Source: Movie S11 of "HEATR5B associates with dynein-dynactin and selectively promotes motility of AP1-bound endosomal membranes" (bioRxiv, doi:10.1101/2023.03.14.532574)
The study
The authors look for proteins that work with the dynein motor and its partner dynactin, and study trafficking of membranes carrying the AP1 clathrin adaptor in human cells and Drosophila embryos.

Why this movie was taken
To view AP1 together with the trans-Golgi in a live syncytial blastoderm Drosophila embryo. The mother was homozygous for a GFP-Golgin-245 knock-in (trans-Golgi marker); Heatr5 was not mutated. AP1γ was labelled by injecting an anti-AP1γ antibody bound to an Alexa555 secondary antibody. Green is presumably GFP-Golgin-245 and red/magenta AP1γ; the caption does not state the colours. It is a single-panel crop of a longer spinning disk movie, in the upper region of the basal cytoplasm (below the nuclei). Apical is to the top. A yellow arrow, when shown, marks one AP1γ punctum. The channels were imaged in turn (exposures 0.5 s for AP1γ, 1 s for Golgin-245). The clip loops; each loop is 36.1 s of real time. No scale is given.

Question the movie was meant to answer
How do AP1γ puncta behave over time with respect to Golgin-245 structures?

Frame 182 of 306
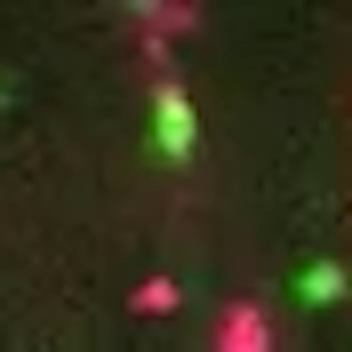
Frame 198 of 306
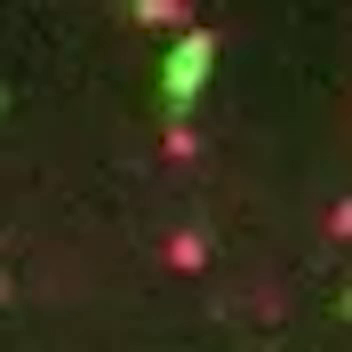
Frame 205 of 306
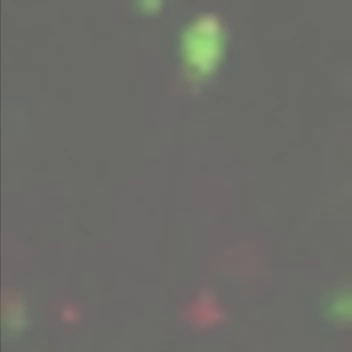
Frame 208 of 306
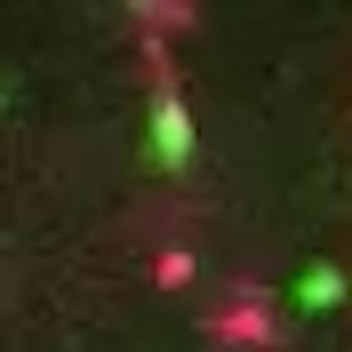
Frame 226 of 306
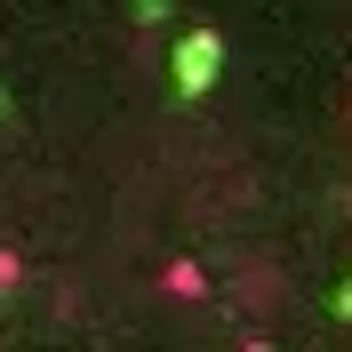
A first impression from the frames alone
Three separate AP1γ puncta rise apically and then fall basally within the same ~10 s, while the bright Golgin-245 elements sink. Ordering the displayed frames by loop phase (182, 183, 209, 235, 261, 287, 192), the arrowed punctum climbs to the Golgi and then drops. The edge punctum climbs in 209-261 and is falling by 287. The second basal punctum climbs until about 235 and is lower again by 261-287. The notes follow only the arrowed punctum and link its reversal to Golgi contact. The other two reverse at a similar or earlier time without touching a bright Golgin-245 element, so contact may not cause the turn. Over the same steps the Golgi element and its neighbour move basally, so simple drift does not explain the rise. Inference: a shared AP1γ-specific transport bias (a brief dynein-favouring state along a common microtubule array), or sheared cytoplasmic flow, may move the AP1γ membranes together. Three puncta over one reversal could still be coincidence.

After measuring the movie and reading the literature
AP1 membranes turning together looks like chance
Two AP1-labelled membrane dots, perhaps three, rise and fall within seconds of each other in this clip, but in the full movie of the same embryo dots at that spacing move independently on average, so chance is the simplest reading, although this single event could not be tested on its own.

Tests that the claim needs but lacks come first: no chance probability was calculated for this single event, no flow tracer or acute dynein block exists in this embryo, and the samples around the event were dropped from the clean average because a drawn box spoils them.

In the syncytial fly embryo, AP1 membranes shuttle beneath the nuclei. The reader saw three AP1 puncta rise and fall together while Golgin-245 bodies sink. Two of three are clear. The arrowed punctum climbs from y 304 to 180 (frames 181-188), meets the Golgi and drops to 249 by frame 194. The edge punctum climbs to 152 at frame 186 and reaches 203 by frame 193, though its rise is seen for only two steps. The second basal spot loses over half its contrast while turning and touches the crop border, so it may not be one object. The turns are staggered by about three frames. The Golgi and neighbour do sink in frames 183-187, but an AP1 cluster apical to the Golgi sinks too. Only two of four AP1 objects net rise over these steps, which argues against an AP1-wide switch.

In the uncropped parent, S10, AP1 pairs at the arrowed-to-edge spacing show no average coupling (r 0.000, 35,032 pairs). Turning is common: of 381 turns, 40.2% have at least two turning neighbours, against 37.1 +- 2.6% after time shifts. Added artificial shared motion raised both measures, although the turn test is marginal for the smallest addition. Joint turns exceed chance by 2 sd in 0 of 4 datasets, though all four are slightly above it.

Some results go the other way. AP1 pairs closer than about 3.5 um in S10 are weakly coupled (r 0.073 and 0.037). At 35-55 px, S7 after UV (0.041), S7 under colcemid (0.030), S6 mutant (0.021) and, borderline, S6 control (0.020) lie above their nulls; their scales were not measured. Coupling under colcemid suggests stirring or clustering, which is inference. It raises the odds of local flow, so I put chance at about 75% and local flow or bundle motion at about 17%.

The paper reports the arrowed punctum's path (Fig 7A, legend) and frequent single-particle reversals, but I found nothing on joint turning. Reversal without regulators is known in vitro (PMC10662051).

Seen: two puncta, possibly three, turning within seconds. Untested: why, and whether Golgi contact turned the arrowed one. The likeliest reading is ordinary independent bidirectional transport, claimed only for this embryo and as a movie average.

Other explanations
1. Shared AP1-specific dynein-favouring state (about 3%). For: A and C rise in overlapping steps. Against: T, and B net, sink over f183-187 (2 of 4 AP1 objects); r about 0 at A-C spacing in S10. Acute inhibition not available for this embryo.
2. Local flow, stirring or microtubule-bundle movement carrying neighbours (about 17%). For: short-range coupling in S10; weak longer coupling in S7 and S6, including colcemid (0.154 at 8-20 px, 0.030 at 35-55 px), where microtubule motors cannot easily explain it. Against for this event: null at A-C spacing in S10; neighbour Golgin, Golgi and T sink as A and C rise, so only sheared flow would fit. No tracer: untested.
3. Stage or frame drift (<1%). Registration gives 0-0.1 px vertical per S10 sample; fixed borders may bias it, but objects move in opposite directions.
4. B is a mismatch or focal event (about 40%, for B alone): contrast more than halves at the turn, border contact.
5. Golgi contact causes A's turn: cannot tell from one event. C turns away from a bright Golgi body inside the clip, but dim Golgin objects near C outside the crop were not checked. Contact was not shown to be required or irrelevant.
(Remainder about 4%: other causes.)

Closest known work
Nearest: PMC10690479 (opened by passage; published version of the source): same movie type and the same single-particle bidirectional AP1 transport with Golgi contact; in the passages read, no test of joint turning. What is left as new is only a mostly negative measurement: no movie-wide coupling at the A-C spacing in S10.
PMC10662051 (opened by passage): vesicles with purified dynein-dynactin-BICD2 and kinesin-3 reverse without regulators; same run/pause/reversal behaviour, in vitro, single vesicles.
PMC2582182 (opened by passage): bidirectional lipid droplet runs in Drosophila embryos; net direction changes over minutes, not seconds.
PMC4895713 (abstract only): directed endosome traffic stirs other organelles; fungus.
PMC5688094 (abstract only): active diffusion and advection in the Drosophila oocyte.

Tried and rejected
- My first draft said shared motion was absent in 4 of 4 movies/panels. Re-reading a check showed small positive correlations at 35-55 px in S7 and S6; that statement is withdrawn.
- First S10 channels were cross-contaminated (AP1 x Golgin r 0.93 at 0-4 px); the apparent lagged coupling was discarded and channels unmixed. S10 unmixed still gives AP1 x Golgin 0.396 at 0-4, 0.331 at 4-8 and 0.070 at 8-20 px, which may be co-transport or remaining bleed-through.
- The overlaid S11 box produced false static tracks in S10; those samples, which include the event itself, and static tracks were dropped in a check. The movie average therefore does not contain the event.
- Unmixed Golgin set is small (139 tracks, 47 turns): r 0.275 at 8-20 px, 0.114 at 20-35 px; joint turns 0.000, null 0.009 +- 0.020. Weak test.
- S10 was decoded at every second frame (about 3.2-3.6 s).
- S6, S7, S8 had no spike-in of their own, and no scale was measured.

